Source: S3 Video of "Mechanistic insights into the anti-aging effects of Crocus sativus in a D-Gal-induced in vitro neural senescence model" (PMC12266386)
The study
The authors expose cultured human SH-SY5Y neuroblastoma cells to D-galactose (200 mM, 24 h), a sugar used to induce a senescence-like state, and test what a hydroalcoholic extract of saffron (Crocus sativus) stigmas does when given for 24 h beforehand.

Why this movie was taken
It is the extract-then-D-galactose condition in a set of three; the other two movies show control cells and cells given D-galactose alone. Live cells on coated glass-bottom wells were imaged by label-free holotomography (Nanolive 3D Cell Explorer-fluo, 60x/0.8 dry objective). There is no dye or fluorescent marker; the greyscale contrast comes from the label-free holotomographic signal. Single panel. Images were taken every 10 min; the file repeats frames (360 frames, about 165 distinct). No clock or scale bar is visible in the frames supplied. The extract dose for this movie (50 or 100 µg/ml were used in later experiments) and when filming began relative to the treatments are not stated.

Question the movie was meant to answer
What do cells given the extract before D-galactose look like, and how do they behave over time?

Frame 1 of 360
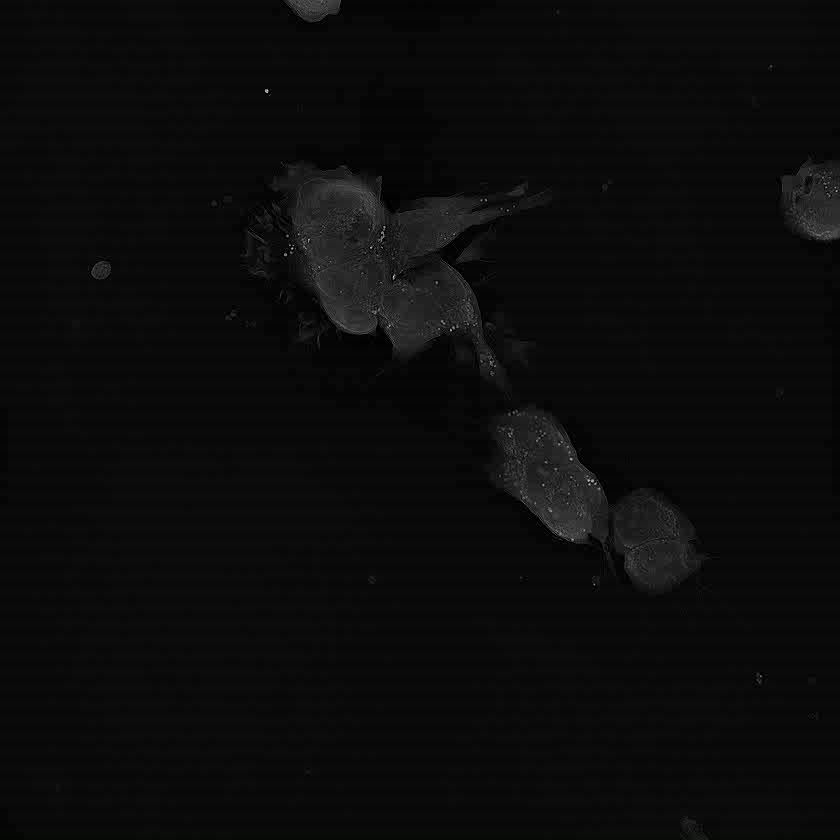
SH-SY5Y cells are neuroblast-like tumour cells that normally divide, crawl over the substrate, cluster through cell-cell adhesion and extend short neurites built on actin and microtubules. In other work, excess D-galactose loads cells with reducing sugar and its metabolites, raising oxidative stress and glycation and pushing cells toward a senescence-like state: arrested division, spreading and flattening, and accumulation of lysosomes or lipid. Saffron stigmas contain crocins and other antioxidants, so the experiment asks whether cells given the extract first keep a healthy shape, motility and capacity to divide. Contrast here follows refractive index, so dense organelles stand out without a label.

At the start the cells are attached and intact, gathered in a sparse chain of small groups. The upper group holds compact, thick cell bodies with thin, ragged lamellae at its outer edge, while one neighbour stretches out a forked, tapering process and another sends a granule-bearing extension toward the next group. Dense granules, probably lipid droplets or lysosomes, are scattered through the cytoplasm and collect near some cell edges. Two rounded cells pressed together at the chain's far end could be recent daughters, or simply adherent neighbours. No widespread blebbing or fragmentation is evident, but one frame cannot reveal division, arrest or protection by the extract.

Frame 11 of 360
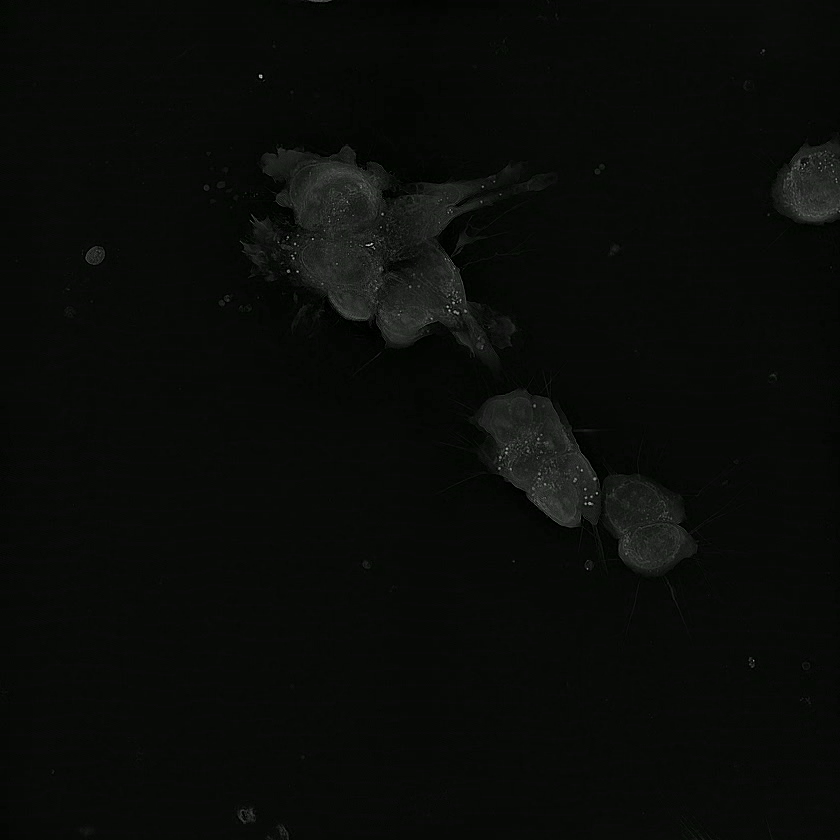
Over roughly 40 minutes the cells remodel their edges and reposition organelles without moving apart, since the whole chain shifts together with the debris, which is stage drift and not migration. Beside the granule-bearing extension, a thin lamella appears, shrinks and spreads again into a small ruffled fan. This is probably actin-driven protrusion and retraction as the cell tests the substrate, while the forked process of its neighbour persists. Hair-like fibres now radiate from the middle and far groups; they could be filopodia or retraction fibres, although a focal plane nearer the glass would also reveal them.

In the middle group, granules scattered through the cytoplasm at the start gather into a band between the cell bodies, leaving the upper end clearer. Microtubule-based transport could do this, with some contribution from focus. The two far cells stay joined, so their relationship remains unresolved. No cell divides or dies here, and this interval alone cannot show protection by the extract.

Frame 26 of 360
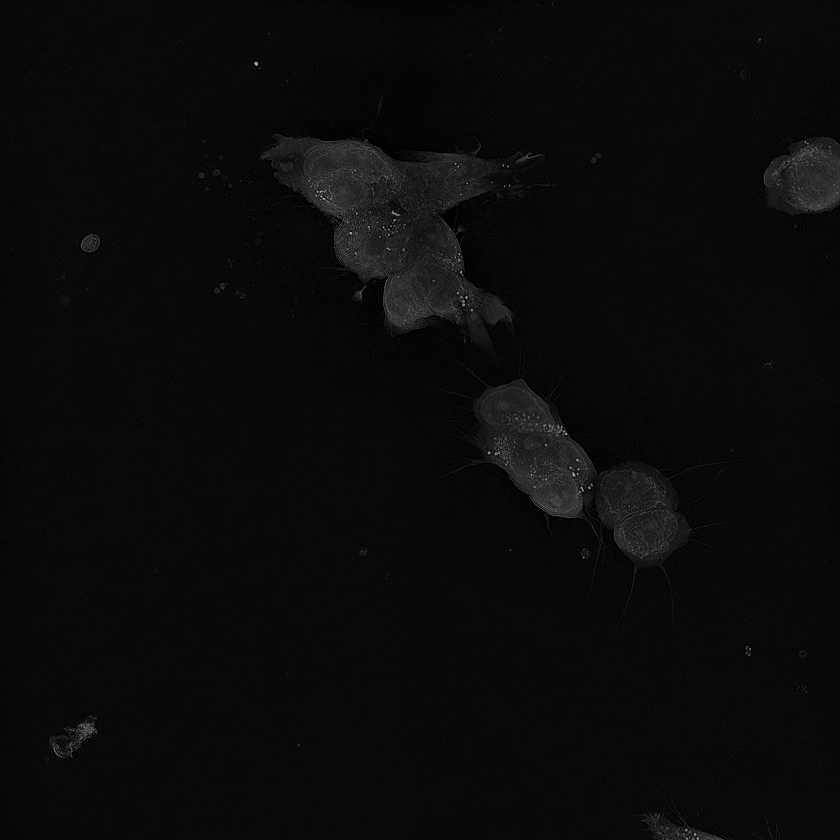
The upper group is pulling itself into a tighter, more elongated shape, as one cell withdraws its leading edge over about an hour. That cell's broad, ruffled outer lamella persists through most of the interval, then collapses quickly into fine fibres and disappears. Its body rounds inward against its neighbours, leaving a thin stalk with a swollen tip on the substrate. This sequence fits loss of adhesion followed by actomyosin contraction, with the fibres probably marking the last attachment points.

The cell above does the opposite, drawing its ragged margin into one tapered lamella, while the granule-bearing extension keeps its ruffled fan. The forked process is shorter and less clearly divided, so it is not growing as a neurite here.

In the middle group, granules now sit in separate clusters along cell borders, so their repositioning continues. The far pair stays joined. No division or death is apparent; the cells remain dynamic, but protection by the extract cannot be judged without the other conditions.

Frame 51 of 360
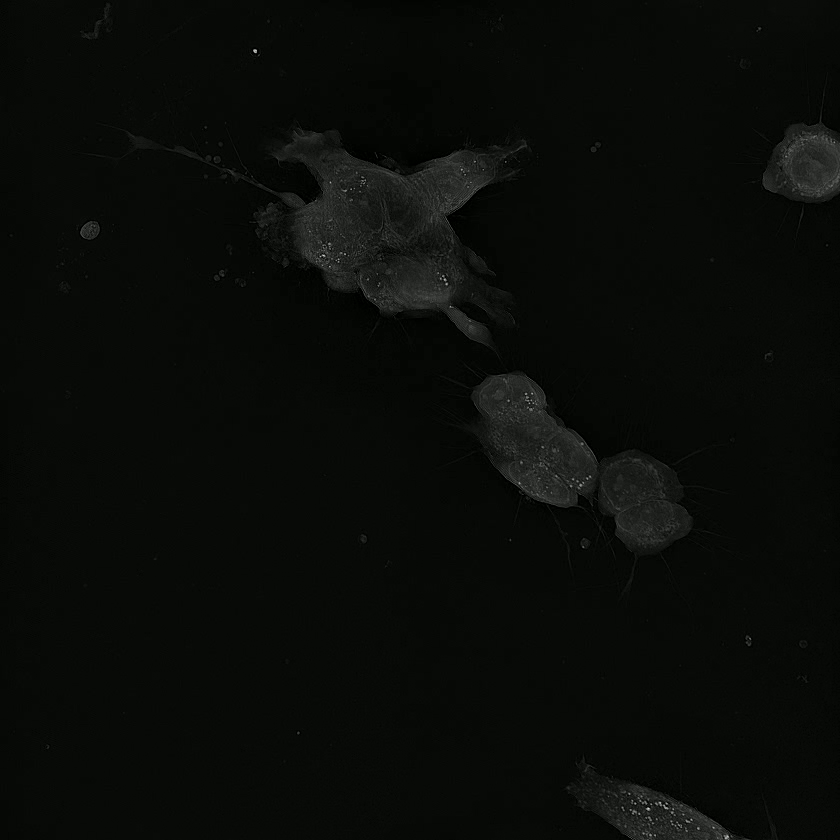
The upper group reorganises from a chain into a compact star over about 100 minutes, and the cell that had rounded up recovers its spread form. Its granule-rich body stays in place, flattens among its neighbours and puts out a ragged lamella again, so the earlier retraction was reversible and not an early sign of death. Beside it, a separate round body first appears out of focus, clear of the group's edge, then comes into focus against the group within about 20 minutes with a nucleus-like outline inside. It is probably a rounded cell held above the substrate or settling from the medium, and within a further 40 minutes it flattens into the group.

From this side, and probably from that newly flattened cell although borders are hard to trace, a long thin process grows out and reaches a branched, fibre-tipped end within about half an hour. Its tip advances over bare substrate while the body stays put, which favours active, microtubule-supported, neurite-like extension over a retraction fibre.

The granule-bearing cell now has two separate processes, one a thicker tapering arm reaching toward the middle group without clear contact. An elongated, granule-rich cell crawls into view from below. The middle group and far pair stay in place, with granules still shifting. No division is evident; this motility argues against immobilisation, but not for protection specifically.

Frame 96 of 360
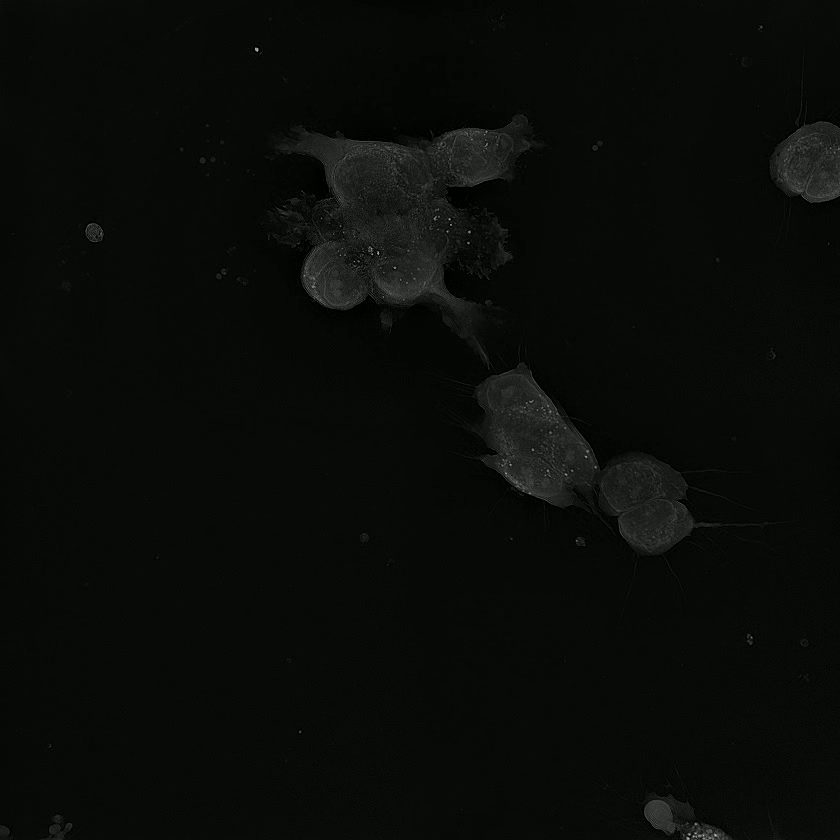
The cell at the field's edge divides, the first clear division here, so at least one cell in this condition can complete the cycle. Over the interval of about 3 hours it withdraws its margin, loses its visible nuclear outline and becomes a smooth sphere with mottled contents. Two pale masses then lie toward opposite sides as the outline pinches between them, and 10 minutes later two round bodies stand apart, each about two thirds of the sphere's diameter, which then flatten against each other. This fits mitotic rounding, driven by cortical actomyosin and swelling, followed by anaphase and cytokinesis, although individual chromosomes are not resolved. The resulting pair resembles the far pair, making a sister relationship there more plausible.

The upper group's long process is lost within about 20 minutes, so it was transient, not a stable neurite. Rounded bodies bulge from the group's lower side while a broad ruffled lamella spreads opposite the older one, probably through renewed actin polymerisation. Thin strands bridge briefly to the middle group, withdraw, then a broader process reaches toward it again.

The granule-rich cell contracts out of view beside a smooth, pale sphere, either a large bleb or a separate rounded cell; injury is possible but unproven.

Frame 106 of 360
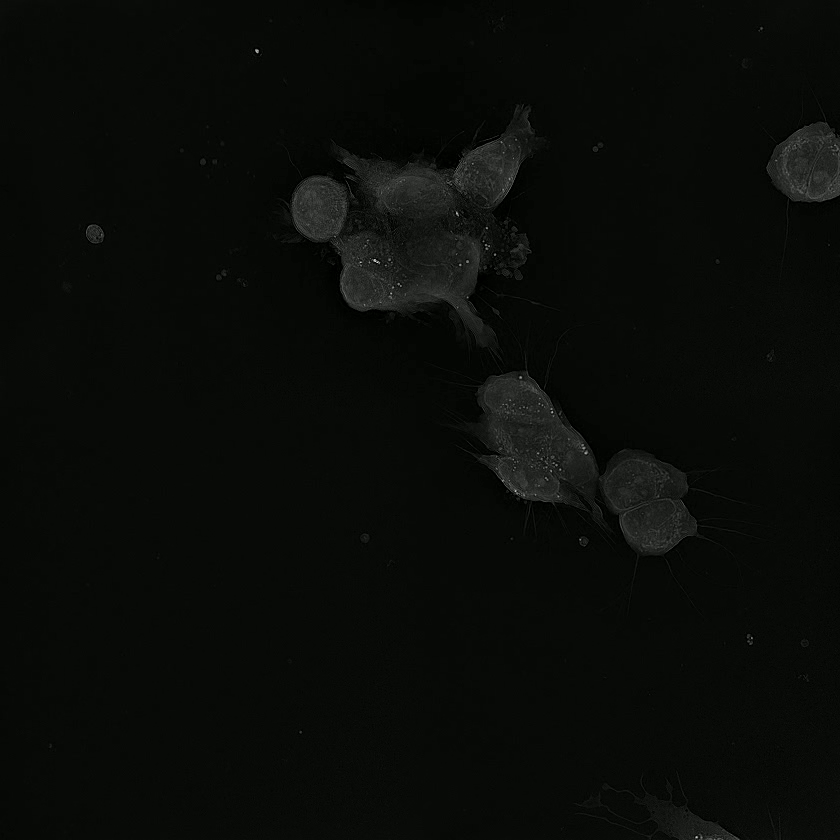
The upper group rearranges again as one of its cells gives up its spread shape and rounds up. Over roughly 40 minutes this cell's tapered arm thins to a fibre and its body bulges into a large dome with mottled contents and no clear nuclear outline. A compact, smooth sphere, probably the same cell, then sits at the group's side, still beside its neighbours, while a flatter neighbour with a ragged margin occupies the vacated border. Loss of adhesion with cortical actomyosin contraction would explain this. Mitosis is a serious alternative, because the nuclear outline is lost and the sphere's diameter is about a quarter smaller than the dome's 20 minutes earlier, as it would be after cytokinesis. Neither a cleavage furrow nor a second daughter can be followed among the overlapping bodies, and in HeLa cells rounding in interphase can look much like mitotic rounding [PMC10165398].

Elsewhere in the group, the granule-bearing lamella shrinks into a knobbly, bleb-like remnant, and the arm toward the middle group shortens without lasting contact.

The granule-rich cell below spreads again into a lamella with fine, filopodia-like fibres, and the pale sphere is no longer distinct. This weakens my earlier suggestion of injury and favours a transient bleb or contraction. The newly divided pair stays joined and puts out thin fibres, consistent with re-attachment after mitosis.

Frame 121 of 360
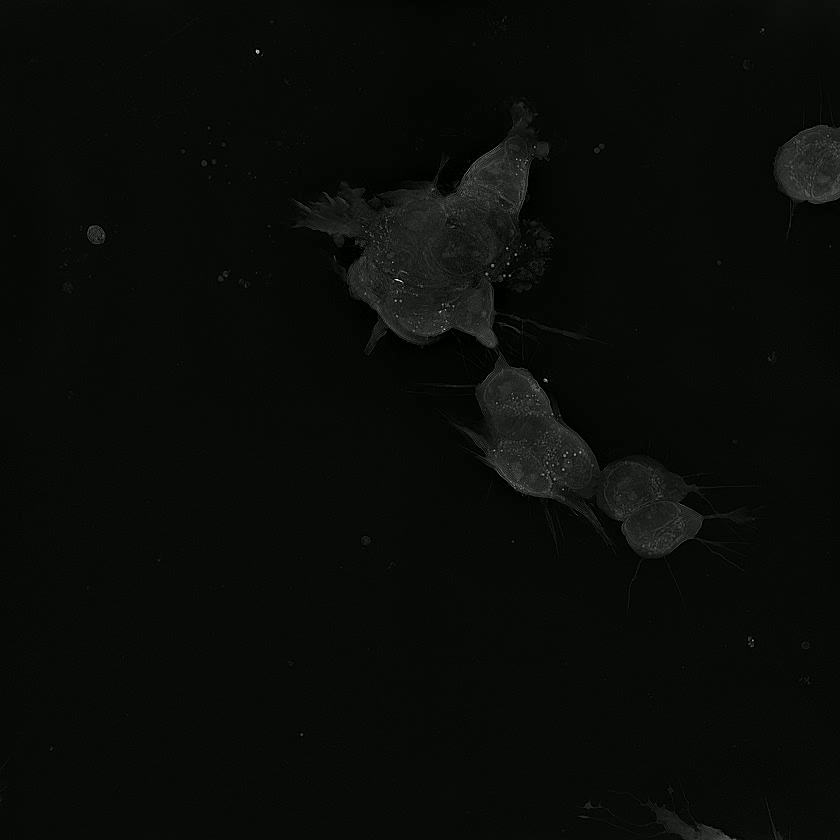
The rounded cell at the upper group's side rejoins its neighbours within about 30 minutes. It moves inward while still a smooth sphere, then loses its outline as a broad, ragged lamella spreads from the same place. This suggests renewed adhesion and actin-driven spreading after a contractile phase. Such quick respreading would fit a daughter cell after mitosis as well as a cell that had rounded in interphase. No paired daughters are resolved, and overlapping cell bodies could hide one, so a division stays open.

The upper and middle groups also close the gap between them. The upper group's arm narrows, splits and shortens to a knobbed stalk, then a broad cell body pushes out behind it as a cone. The facing middle cell draws its blunt end into a point, leaving the two tips almost touching. Filopodial contact and traction could pull them together, but a stable junction is not resolved.

In the far pair, one cell tapers outward and sends out a thin process with a small fan-like tip, probably growth-cone-like. The bleb-like remnant persists.

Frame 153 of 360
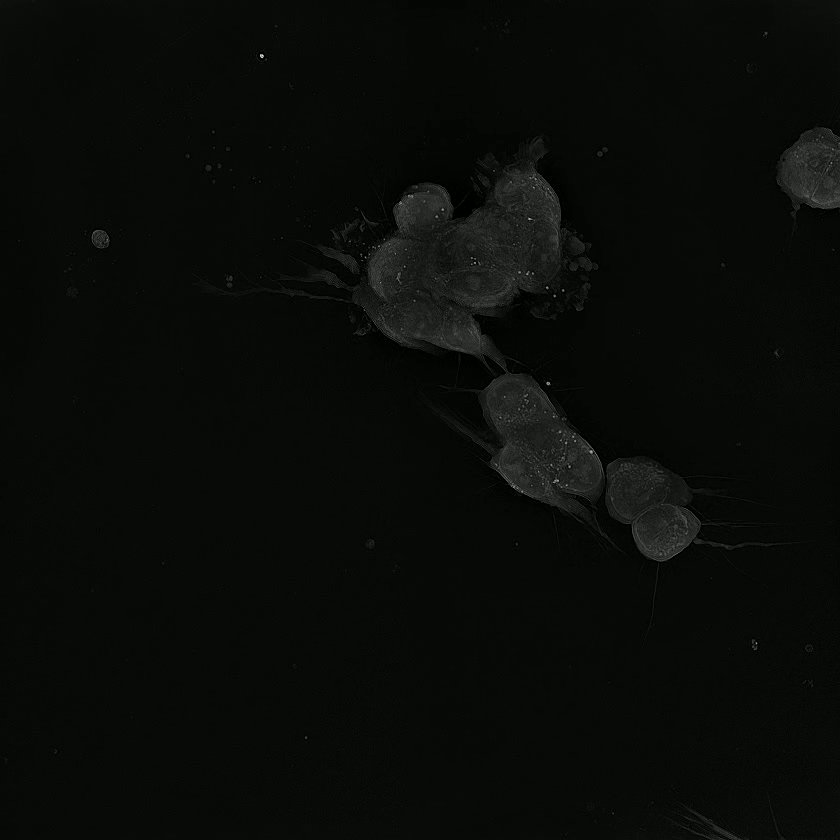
The upper group contracts into a compact mound and then reopens over roughly 2 hours, so its adhesions remain changeable. The cone facing the middle group withdraws and the middle cell's point becomes blunt, showing that their near-contact did not mature into a stable junction. Late on, a lower cell elongates and sends a forked taper back across the gap, almost reaching its neighbour again.

On the opposite side, a smooth dome emerges and becomes a small, round body still attached to the group. Cortical contraction and weakened substrate adhesion could expel a cell this way; mitotic rounding or a large bleb remain possible, with no division resolved. Nearby, the ragged lamella breaks into narrow strips, while a lower cell projects a long thin process beyond the old margin, favouring new outgrowth over a retraction fibre alone.

The bleb-like remnant now carries clustered round vesicles, suggesting membrane blebbing or shedding, although the adjacent cell body remains intact. The far pair repeatedly replaces its thin processes, showing exploration without stable neurite growth.

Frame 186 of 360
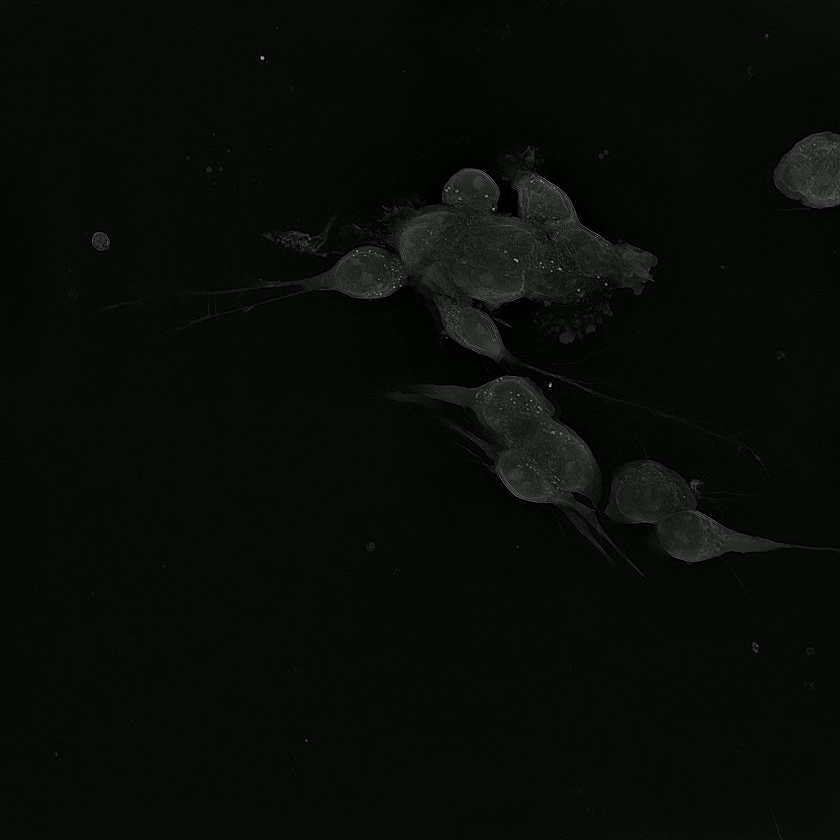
Several cells switch from compact clustering to polarised, neurite-like shapes over a little more than 2 hours. One cell bulges from the upper group's outer side, elongates within about an hour and becomes a spindle, holding its neighbours by a narrow contact while its long process ends as two diverging branches. The cell facing the middle group also narrows, and a very long thin process now runs from its tip past that group. Later, a middle cell pushes out a tapered arm and one far-pair cell draws into a cone with a process leaving the field. Microtubule-supported extension, pulled by adhesive tips, probably drives this. Whether these processes are stable or reflect differentiation is unknown.

The small round cell stays attached, with granules and a nucleus-like body inside, which argues against a bleb and makes mitotic rounding less likely.

Beside the vesicle remnant, an intact cell advances behind a cluster of blebs that gives way to a ruffled edge. This favours bleb-assisted protrusion there over damage, although the older vesicles remain.

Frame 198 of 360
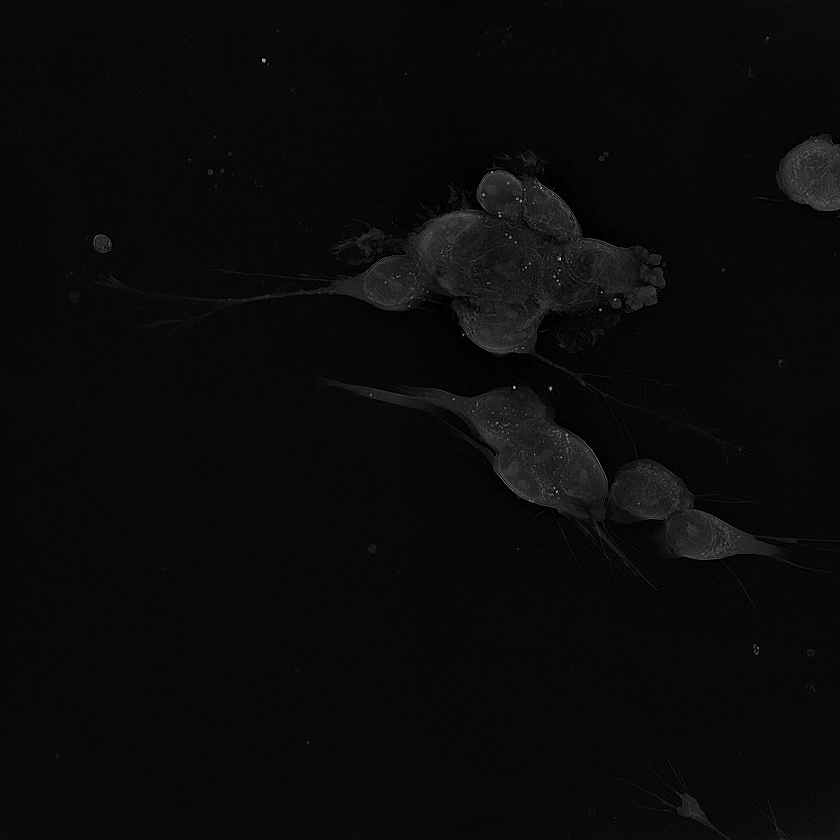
The upper group pulls its cell bodies back together over about an hour while their long processes stay out, so neurite-like reach and cell-cell cohesion work at the same time. The spindle cell draws inward and broadens its contact with the group, yet its process tip keeps its distance and its branches reorganise. The cell facing the middle group shortens into a broad dome against its neighbours, with its process still extended and newly branched. Actomyosin contraction and cell-cell adhesion probably pull the bodies in while adhesive tips hold. The small round cell closes the gap to its neighbour, weakening my earlier idea that it was being expelled.

At the group's leading edge, large blebs replace the ruffles, so the switch I described is reversible. Pressure-driven blebbing probably alternates with actin polymerisation; local injury remains possible, though the cell stays intact.

The middle group's arm lengthens and now contains granules, and a growth-cone-like tip with radiating filopodia enters from below. No division is visible.

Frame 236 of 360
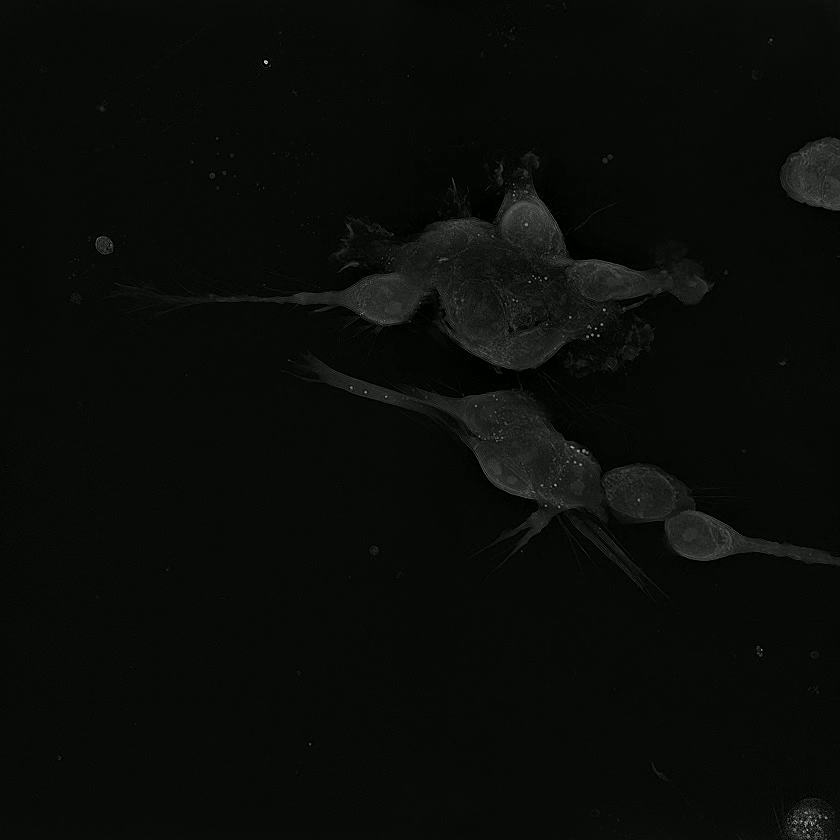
Across about two and a half hours, several cells consolidate their thin processes into thicker, neurite-like shafts, while another tests a contact and gives it up. The cell facing the middle group narrows from a dome to a spindle and swings its tip to its neighbour within about 90 minutes. It then shortens over the next hour into a smooth mound, and its long process is largely lost. Weak adhesion at the tip, overcome by actomyosin contraction and cohesion within its own group, would explain this.

The spindle cell and the outer far-pair cell keep thicker shafts, and the middle group's arm now carries spaced granules behind a splayed, growth-cone-like tip. Microtubule-based transport probably supplies these arms. Blebs at the upper group's leading edge give way to a tapered arm with a swollen tip, again favouring reversible blebbing over injury. The small round cell loses its separate outline as its neighbour enlarges and tapers outward; overlap is likelier than fusion.

The process from below lengthens for about an hour, then withdraws within roughly 20 minutes, leaving only a small bead of membrane. A round, granule-packed, clear-rimmed cell beside it drifts in and out of focus, so it is probably loosely attached and possibly stressed or dying. No division is visible.

